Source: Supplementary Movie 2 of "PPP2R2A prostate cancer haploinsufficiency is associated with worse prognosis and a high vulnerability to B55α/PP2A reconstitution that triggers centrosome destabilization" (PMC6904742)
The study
The authors study B55α, a regulatory subunit of the phosphatase PP2A encoded by PPP2R2A, in human prostate cancer cells. They raise or remove B55α in cultured lines and test what this does to growth and the cell cycle.

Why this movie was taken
It is the doxycycline-treated half of a pair; Supplementary Movie 1 shows untreated cells. The cells are most likely DU145-iB55α-EGFP-H2B, a prostate cancer line with low natural B55α in which doxycycline switches on Flag-tagged B55α, roughly doubling the total. A PC3 version of the line was also filmed, and the caption gives only the movie number. Green is EGFP-tagged histone H2B, which marks chromatin; nothing else is labelled. Cells were growing asynchronously and were imaged live by confocal microscopy, as a single panel. Fields were tracked for 24-48 h in general, but the frame interval, the duration of this clip and the scale are not stated, and no clock is visible in the frames supplied.

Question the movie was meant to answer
When B55α is raised, how do the chromosomes behave over time, and what becomes of the cells?

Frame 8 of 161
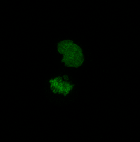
Two human prostate cancer cells, probably DU145, are seen here only through their chromatin, marked by EGFP-H2B; their spindles, membranes and induced B55α are invisible. In a normal division, CDK1 drives chromosome condensation and spindle assembly, microtubules gather the chromosomes into a plate, and the spindle checkpoint holds back anaphase until kinetochores are attached. PP2A-B55 removes many CDK1 phosphates. Work in other cells shows that the Greatwall-ENSA/ARPP19 pathway restrains it on mitotic entry and releases it for exit. Doxycycline roughly doubles B55α, so the experiment asks whether a shifted kinase-phosphatase balance disturbs chromosome alignment, segregation or survival.

The cells are at different cycle stages, as expected in an asynchronous culture. One is in interphase: its chromatin is dim, evenly spread and smoothly bounded, in a large nucleus with a deep indentation, a shape common in cancer lines. Its neighbour is in mitosis and is losing a metaphase plate. At frames 1-6 its compact chromosomes form a band about twice as long as wide, narrowest at frames 1, 4 and 6, so most had already been aligned. No anaphase follows. By frames 7-8 the band is shorter, dimmer and ragged, with projecting arms and a fainter clump beside it. Chromosomes may be slipping off the plate, or the spindle may have tilted; the fainter clump may be displaced chromosomes or a micronucleus. How long this cell had been in mitosis before filming, and whether B55α is responsible, cannot be told.

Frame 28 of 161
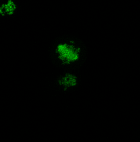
The upper cell has entered mitosis while its neighbour remains stuck in it. Its nucleus stayed smooth until about frame 18. By frame 21 its chromatin had coarsened and gathered at the rim of a two-lobed nucleus, as in prophase, and by frames 24-25 the chromosomes formed a narrow plate with one small piece left outside. CDK1 activation is therefore not blocked here, and most chromosomes congressed quickly. The plate lasts to about frame 27 without anaphase; in the paired untreated movie, cells split their plates within one or two frames. It is now broader and ragged, with outlying chromatin but no two separating sets: the spindle may have tilted, or chromosomes may be slipping out of alignment.

The lower cell's plate did not recover. Its condensed chromosomes spread into an uneven, elongated cloud by frame 11 and kept rearranging, without clean anaphase or a re-formed nucleus. A plate that forms, waits and then scatters is what cohesion fatigue produces in other human cells held at metaphase: some sister chromatids part under spindle pull, which re-activates the checkpoint (PMC3149067). Poor attachments are an alternative. Its now smaller, dimmer profile may reflect only a different focal plane. A third cell with clumped, apparently condensed chromatin has moved into view. These two cells alone cannot show that B55α causes the delay.

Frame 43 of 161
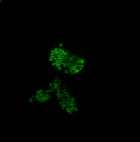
Both cells remain in mitosis, and the upper one has lost its plate without completing anaphase. Its chromosomes formed a thick band at frame 31, broke into clusters by frame 33, bent into an arc, drew back into one round mass by frame 38, and now form two lobes with chromatin between them and one piece outside. True anaphase is essentially irreversible, so this splitting and regrouping favours unstable alignment over the tilting I offered earlier, although spindle rotation through the confocal plane may exaggerate it. Faint unbound H2B still outlines one rounded cell.

The lower chromatin, probably still the same cell, nearly leaves the focal plane at frames 31 and 36. Between these gaps, at frame 35, its clusters trail over about twice the width of the earlier interphase nucleus; they now make a three-armed figure. Tripolar spindles can produce such Y-shaped arrangements, so extra or fragmented poles are plausible, but no poles are labelled here. In other cells, extra poles and spindle rotation arise after chromosomes have scattered from a plate (PMC3149067), so multipolarity here could be a consequence of cohesion fatigue, not its rival. The chromatin in both cells now looks like separate condensed specks. Neither has re-formed nuclei, so CDK1 activity probably remains high despite the extra B55α.

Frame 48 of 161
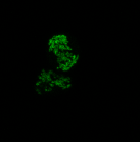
Both cells are still held in mitosis, with their spindles apparently active but unable to finish segregation. In the upper cell, two unequal chromosome masses stay joined by chromatin and do not draw steadily apart, as anaphase sets would. The pair instead swings through a large angle between frames, fitting a spindle that turns inside a rounded cell; sections at different depths could exaggerate this. Many specks are now short rods, probably single chromosomes or chromatids. Two persistent groups fit cohesion fatigue or chromosomes gathered near poles, but H2B alone cannot separate these.

The lower cell's three arms became an arc, then clusters, a looser single mass and now two patches with stragglers. That weakens my tripolar reading: a stable three-pole spindle should hold its figure longer. Neither cell shows re-formed nuclei or the smooth, dense chromatin balls of apoptosis, so their fate remains open.

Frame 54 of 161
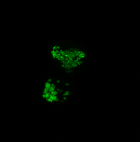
Both cells are still held in mitosis, the lower for at least 53 frames and the upper for about 33 since prophase, and neither is making a directed anaphase. The lower cell drew its loose patches into one compact mass by frames 51-52, so its chromosomes probably still respond to spindle forces. It did not keep that order: it now has a dense, lopsided group with several small clumps scattered across the cell. A poor plate with chromosomes stranded near a pole, or chromatids parted by cohesion fatigue, would fit. Its brighter signal may reflect compaction or focal depth.

The upper cell passes from two lobes to three groups, an open ring-like mass, three arms and now a broad wedge. These reversals again argue against anaphase. The recurring third group makes a multipolar spindle plausible here; a turning one would change shape in a confocal section, so I discounted tripolarity in the lower cell too firmly. Neither cell has re-formed nuclei or shows apoptotic chromatin.

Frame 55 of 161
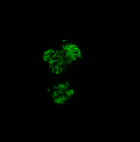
Both cells stay in mitosis, their chromosomes still being moved but not sorted. In the upper cell the broad wedge has opened into three unequal groups joined by looser chromatin, with one small piece outside. The return of this three-part figure strengthens the case for a multipolar spindle, though unlabelled poles and a turning spindle keep it unproven. Intervening chromatin and earlier reversals argue against anaphase, but only continued separation would exclude its start. Many chromosomes appear as distinct short rods, so condensation persists and CDK1 activity probably remains high.

The lower cell's lopsided mass has become several clumps around a sparser centre, with a lone piece now on the opposite side. Chromosomes may have redistributed, or the spindle may have rotated to show a different section. Because the signal dimmed within one frame, the brightness I noted before probably owed more to focal depth than compaction. Neither cell shows re-formed nuclei or apoptotic chromatin.

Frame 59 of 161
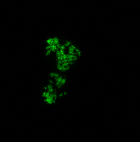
Both cells remain in mitosis, with chromosomes repeatedly pulled into groups but not delivered into daughters. The upper cell draws its three groups into a broad mass by frame 57 and a compact one at frame 58, then opens into a cluster with short arms beside a branched mass around a small chromatin-free space. That regrouping rules out the start of anaphase I left open at frame 55. The gap may be where spindle microtubules exclude chromosomes, as around a pole or in a plate seen end-on, so a multipolar or turning spindle still fits.

The lower cell gathers its clumps into two unequal groups by frame 56. They remain recognisable while their axis swings, with stragglers between and beside them, but do not move steadily apart: their gap is widest at frame 57. Chromosomes held near two poles, or chromatids separated by cohesion fatigue, fit better than orderly anaphase, although an abnormal one remains possible. Neither cell shows decondensing, re-forming nuclei or apoptotic chromatin.

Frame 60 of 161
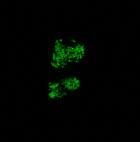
Both cells are still in mitosis, and their chromosomes have been rearranged again without being parted into daughters. In the upper cell, the cluster and branched mass have become a broad, ragged band and a compact group, joined by two strands of chromatin around a small gap, with a few pieces left outside. Because the gap now lies between the groups, I favour microtubules or loose packing over the end-on plate I suggested at frame 59. The bridging chromatin argues against a clean anaphase.

In the lower cell, one group is now larger and rounded, with chromosomes around a sparser centre, while the other has loosened into two clumps with trailing pieces. Chromosomes clustered around a pole, or a plate seen obliquely as the spindle turns, could give the rounded form, and three groups make multipolarity plausible here again. Its granular, uneven edge does not show a re-formed nucleus, though one frame cannot exclude early decondensation. Neither cell shows apoptotic chromatin.

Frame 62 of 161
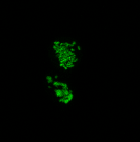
Both cells remain in mitosis, now about 41 frames since prophase for the upper and at least 61 for the lower, and their chromosomes keep regrouping instead of segregating. The upper cell held a large oval mass bridged to a smaller cluster at frame 61, then gathered almost everything into one broad wedge with a single rod outside. Such a reversal within one frame again excludes a committed anaphase; spindle forces may have drawn the groups together, or a turning spindle has brought them into line. The distinct rods show persistent condensation but cannot tell paired chromosomes from separated chromatids.

The lower cell's rounded group gave way to a loose mass beside a ring, then to a curved band, a dense group and detached clumps. That makes the early nuclear re-formation I left open at frame 60 unlikely. Its chromatin looks smoother and more clumped than its neighbour's, perhaps from chromosomes packing together or from focus, but not yet apoptotic.

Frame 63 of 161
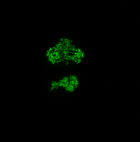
Both cells are still in mitosis, and the upper one has spread its chromosomes apart again within a single frame. Its wedge has become a wide three-lobed figure: two dense groups at opposite ends and a fainter one between and above them, all joined by looser chromatin. One dense group encircles a small chromatin-free centre, as chromosomes would if gathered around a spindle pole. With the return of three lobes, this adds weight to a multipolar spindle, though no pole is labelled and a turning spindle could contribute. Intervening chromatin and earlier reversals argue against anaphase, but only continued separation would tell.

The lower cell's band, dense group and detached clumps now form one tapered, cleft mass, so its chromosomes were probably drawn together, or a different section is in view. It remains clumped and irregular, neither a clear re-formed nucleus nor apoptotic balls. Such complete rearrangements between frames suggest that intermediate chromosome movements are being missed.

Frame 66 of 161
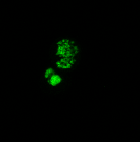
The lower cell is changing state: its chromosomes are packing together rather than scattering again. The cleft mass becomes compact by frame 64, brightens at frame 65 as a straight bar beside a larger curved mass, and is now a dense, nearly round body touching a smaller, dimmer one. Individual chromosomes can barely be made out, and the chromatin covers less area. This could be the start of death in mitosis, or chromosomes clustering as CDK1 activity falls during slippage, when PP2A-B55 would be expected to act. The parallel bar and mass could also be an abnormal, unequal anaphase. Decondensing nuclei would favour exit, further shrinkage and fragmentation death; brightness alone may reflect focus.

The upper cell remains in mitosis with distinct condensed specks. Its three lobes persist at frame 64, but become a broad band and separate group, then a large mass joined to a smaller ring-like cluster. Its spindle is probably still moving chromosomes without a committed anaphase, so the two neighbours' courses may be diverging.

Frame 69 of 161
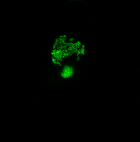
The lower cell is probably dying in mitosis, after at least 68 frames without a recognisable division. Its larger chromatin mass rounds up by frame 67 as the partner fades, and at frame 68 it is a small, smooth, very bright ball with several fragments around it, resembling the collapse and break-up of apoptotic chromatin. It then covers less than half the area that the chromatin filled at frame 63. At frame 69 it is broader, dimmer and blurred, with no fragments in view. A rounded, loosely attached cell shifting through the focal plane could explain that, but decondensation during slippage is not excluded. The unequal anaphase I considered at frame 66 now looks less likely, because no second chromosome set persists. Caspase activity is not labelled, so lasting shrinkage or fragmentation must confirm death.

The upper cell remains in mitosis, about 48 frames after prophase. Its distinct chromosomes pass from separate groups around a clear centre to a joined mass, then a broad arc, so they are still being moved without committed segregation.

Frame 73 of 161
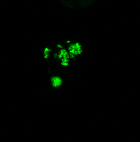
The lower cell's chromatin has settled into a compact, rounded body, which makes death in mitosis more likely. It stays about the same size or slightly smaller from frame 70 and its edge sharpens, whereas a nucleus re-forming after slippage should swell and decondense; the softening I noted at frame 69 was therefore probably focal. Its faint unbound H2B now bulges to one side of the chromatin, as a blebbing cell's would. Only a faint speck lies beside the body, without clear further fragmentation, so a small, compact nucleus after failed exit remains possible.

The upper cell, about 52 frames after prophase, is still in mitosis but begins to pack its chromatin more tightly. Its rod-like chromosomes form a winding band at frame 70, three groups at frame 71 and a broad joined mass at frame 72. They now occupy three unequal clusters, with loose pieces and the clearest gap yet isolating the smallest. Their area has dropped by about a fifth in one frame without loss of total H2B signal, so they have probably clumped, not just left the focal plane. Multipolar pulling fits the recurring pattern, and abnormal anaphase could be starting, but past regrouping urges caution. A dim, even interphase nucleus entering the field shows that not every treated cell is arrested.

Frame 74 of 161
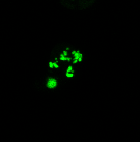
The upper cell has dispersed its chromosomes further, now into four main clusters around a largely chromatin-free centre, about 53 frames after prophase. The right-hand group stays recognisable, while the central mass appears to have split into a branched cluster and a separate lower one ending in a thick bar. Pulling toward several poles would fit, and this is the strongest candidate yet for a multipolar anaphase, but earlier regrouping means only sustained separation would show commitment. The chromosomes also look thicker and more fused than the rods of earlier frames. Their area keeps shrinking while their total H2B signal holds, so a change of focal section is unlikely to be the whole cause; hypercondensation during long arrest, sticking as chromosomes cluster, or early death would fit. No nuclei are re-forming.

The lower cell's chromatin remains one compact, rounded body of similar size, grainier and softer-edged. It neither swells like a recovering nucleus nor fragments further, so death remains likely but unproven.

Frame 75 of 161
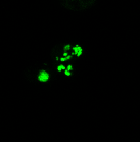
The upper cell is still in mitosis, about 54 frames after prophase, and its chromosomes are now scattered into more clumps rather than delivered to distinct poles. The right-hand group persists and looks tighter, but the central cluster has broken into a bar, a separate clump and a dimmer patch, and the lower group has opened into two. The left-hand cluster now lies closer to the lower group, so the sets are not all moving outward. That weakens the multipolar anaphase I raised at frame 74, although uncoordinated pulling on a disorganised or turning spindle still fits. The chromosomes look thick and fused for a second frame, which makes hypercondensation or sticking somewhat more likely than focus alone. No nuclei are re-forming.

The lower cell has shifted away from its neighbour, as a loosely attached rounded cell can. Its chromatin remains one compact body with a dim bulge, perhaps out-of-focus chromatin or an early fragment; death remains likely but unproven.

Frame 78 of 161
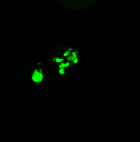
The upper cell's chromosomes have nearly stopped moving, a change from the frame-to-frame reshuffling seen until now. About 57 frames after prophase, its lower clusters fuse into one bent clump by frame 76, and the right-hand group splits into two pieces. The same clumps then stay recognisable through frame 78, shifting only slightly inward. That inward drift further weakens multipolar anaphase. The chromosomes remain thick and smooth, without visible rods, so hypercondensation or sticking now looks likelier than focus. The spindle may be losing force as the cell begins to die, or chromosomes may be clustering early in slippage, although a brief pause is possible. Faint diffuse H2B signal suggests one rounded cell without a cleavage furrow, and no nuclei are re-forming.

The lower cell's chromatin stays compact and smooth, and its dim bulge now resolves into two small knobs beside a detached speck. These persist, so they are probably real fragments or small lobes. Without swelling or further break-up, death remains favoured, but slippage into a compact, micronucleated state is not excluded.

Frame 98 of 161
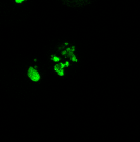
Neither cell is recovering, and the lower one is now ballooning, which favours death over exit from mitosis. The faint unbound H2B beside its chromatin spreads from a small one-sided bulge into a large, dim, rounded area, more than doubling in extent from frame 80 to 96 while its total signal does not fall. This is dilution through a bigger profile, not import into a nucleus. A dying cell that swells would look like this; a cell respreading on its support is the alternative. Its chromatin lies off-centre and enlarges only by about a fifth to frame 90, becomes a grainy oval, then shrinks back close to its frame 78 size. In the paired untreated movie, daughter chromatin more than doubles in area within three frames of anaphase. The lower cell's change is thus too small and too brief for normal nuclear re-formation, though a micronucleated nucleus after slippage is not excluded. One knob merges with or is hidden by the body; the other and the detached speck persist.

In the upper cell, the clumps hold almost the same places for 20 frames, so spindle-driven movement has largely ceased. The upper groups dim gradually, and between frames 91 and 95 the lower clumps become mottled, with darker interiors. Slow degeneration fits this stillness, but local decondensation into several small nuclei is possible; CDK1 and PP2A-B55 activity are not measured.

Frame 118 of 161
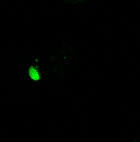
The upper cell is probably dying after its failed mitosis, as its chromatin is dissolving in place. Its clumps are still sharp and bright at frame 101. One group swells and blurs at frames 102-103, and by frame 105 all are softened and much dimmer. The cell's H2B signal halves between about frames 102 and 106; by frame 111 only ghosts remain in the same positions, and now under a twentieth is left, with one tiny speck. The neighbour stays bright, so bleaching or a whole-field focus shift cannot explain this. Rupture with loss of histone and DNA breakdown, as in necrosis, would fit; so might EGFP quenching by acidification, while local movement out of focus is less likely because the ghosts keep their pattern.

The lower cell keeps one oval chromatin body with its knob and speck. It has narrowed slightly and brightened, which fits slow, pyknotic compaction, and dim H2B still fills the enlarged area around it instead of clearing, as it would into a working nucleus. A micronucleated nucleus after slippage remains possible but less likely.

Another cell passes the edge of the field at frames 98-104 with a dense, very bright chromatin wedge inside a faint rounded outline. It may be a mitotic plate seen obliquely or collapsing chromatin, so these two cells are probably not the only ones with condensed chromatin.

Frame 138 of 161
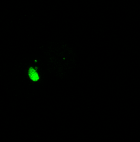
The lower cell is now almost inert, which makes death after its failed mitosis likelier than survival with a micronucleated nucleus. Over 20 frames its chromatin keeps the same tapered outline, size and bright lower end, with the knob and detached speck in fixed relation to it; only the grain coarsens slightly and the knob becomes fainter and more ring-like. A living nucleus re-formed by slippage would usually rotate, deform or swell as the cell respreads. Here the whole body shifts only slightly, together with the remnant of the upper cell, so this is probably passive drift. Faint H2B still lies around the chromatin, so it has not been cleared into a nucleus. A quiescent, poorly motile cell cannot be excluded without a membrane or viability marker.

The upper cell's last ghosts fade to near background, leaving one persistent speck, probably a compact chromatin fragment, within a barely visible rounded outline. With no recovery, its loss of chromatin-bound H2B looks permanent, consistent with death. Neither cell has produced daughters.

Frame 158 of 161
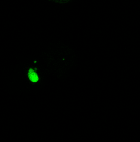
The lower cell's chromatin is still inert for a further 20 frames, which strengthens the case for death after failed mitosis. The compact body keeps its size and outline, and the knob and speck keep their positions beside it. Its upper end looks slightly dimmer and more distinct as a lobe, but it neither decondenses nor breaks up. The upper cell leaves only its single speck, so its loss of H2B signal was not reversed.

An interphase nucleus, dim and finely granular, returns to the edge of the field by about frame 145, where one had lain through much of frames 70-132. It withdraws by frame 155 and edges back by 158. That shows at least one probably living, motile cell nearby and makes the lower cell's stillness more telling, although rounded or quiescent cells may also stay put. Small bright H2B bodies touch the far edge briefly at frames 146-147 and 152, too cut off to identify.

Overall, both cells formed a plate and lost it, and neither produced daughters; the upper probably died, the lower likely did. In the paired untreated movie, four cells passed from early condensation to anaphase in about three frames, so this arrest is far outside that range. Two arrested cells in one field still cannot assign it to B55α.

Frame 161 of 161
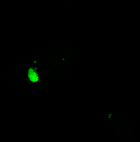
Neither tracked cell changes in these last three frames, so the movie ends without rescue or division. The lower cell's chromatin keeps its compact, tapered outline, with the knob and detached speck in place, and small shifts in its grain are no more than frame-to-frame flicker. Death after failed mitosis remains the better reading, but a surviving, immobile micronucleated cell is not excluded. The upper cell still shows only its speck.

The interphase nucleus at the edge slips out of view by frame 160, consistent with a living cell moving nearby. At frame 161 a small, dim, two-part H2B-positive body appears well away from both cells, beside a much fainter, nucleus-sized haze. Small bright bodies showed briefly at the nearest edge of the field at frames 117-118, 146-147 and 152, so this may be part of a cell that moves in and out of view there: a micronucleus or a fragmented nucleus beside an out-of-focus one, or dead-cell debris. One frame cannot tell, and nothing links it to the tracked cells.

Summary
Mitosis depends on CDK1 condensing chromosomes, a spindle aligning them, and a checkpoint delaying anaphase until attachments are sound. PP2A-B55 removes CDK1 phosphates, mainly to promote exit. EGFP-H2B shows only the chromatin of this cycle. The lower cell began the movie with a metaphase plate (frames 1-6) and lost it by frames 7-11. The upper cell was then in interphase, reached prophase by about frame 21, formed a narrow plate at frames 24-27 and lost it by frame 29, so mitotic entry and congression worked in both. Their chromosomes then repeatedly split and regrouped without committed anaphase, probably under continuing spindle forces and checkpoint arrest. The lower cell's chromatin compacted at frames 64-68; its faint unbound H2B then spread over a much larger area (frames 80-96) and the chromatin became nearly inert. The upper cell's chromatin clumped from frame 73, almost stopped moving by frame 78, and lost its signal between frames 102 and 118. Neither cell produced daughters. If this clip spans the stated 24-48 h, one frame is about 9-18 minutes and the upper cell's 52 frames from prophase to clumping are about 8-16 h, but this is a guess.

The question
Partly answered. In these doxycycline-treated cells, chromosomes condense and align, but the plate is not resolved by anaphase: it scatters (frames 6-11 below, 27-33 above) and segregation fails. In the paired untreated movie, four cells went from early condensation to anaphase in about three frames and all formed two daughter nuclei. The contrast is large, but it rests on two arrested cells and one field per condition, with no B55α, spindle or viability marker, so it supports a link to the treatment without proving that B55α is the cause. The upper cell probably died, because its chromatin signal disappeared in place while its neighbour stayed bright. The lower cell likely died too: its chromatin stayed compact to frame 161 and faint H2B was not cleared from around it. Slippage into a compact, micronucleated nucleus is not excluded.

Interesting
First, both cells aligned most chromosomes, waited, then scattered them, and the upper one repeatedly formed three groups (frames 55, 63, 71). In other human cells held at metaphase, partial loss of sister cohesion scatters the plate, re-activates the checkpoint and is followed by extra poles and spindle rotation; the cells stay in mitosis for hours, then die or exit (PMC3149067). That sequence would explain both the scattering and the multipolar-looking figures. Loss of the plates is fairly certain, the mechanism is not, nor is what first blocked anaphase. Image tubulin, centrosomes and kinetochores in three dimensions, and check for paired or separated chromatids in chromosome spreads.

Second, neighbours after similar failures ended differently: one chromatin mass stayed compact inside an apparently swollen cell, the other lost its signal. This may reflect different death routes, or slippage against death. The difference is clear, its cause uncertain. Add caspase, membrane-integrity, cyclin B1 and nuclear-envelope reporters.

Third, the upper cell's rods became thick, smooth clumps (frames 73-76), shrinking by about 40% in area with little loss of H2B signal, before movement nearly ceased, over 20 frames before dissolving. Chromosome sticking or spindle failure could precede death; I am fairly confident of the order, less of the cause. Track Ki-67, which changes from separating to clustering chromosomes at mitotic exit (PMC8786303), with microtubules and ATP, and repeat with a B55α mutant that cannot join the PP2A core and doxycycline-only controls.

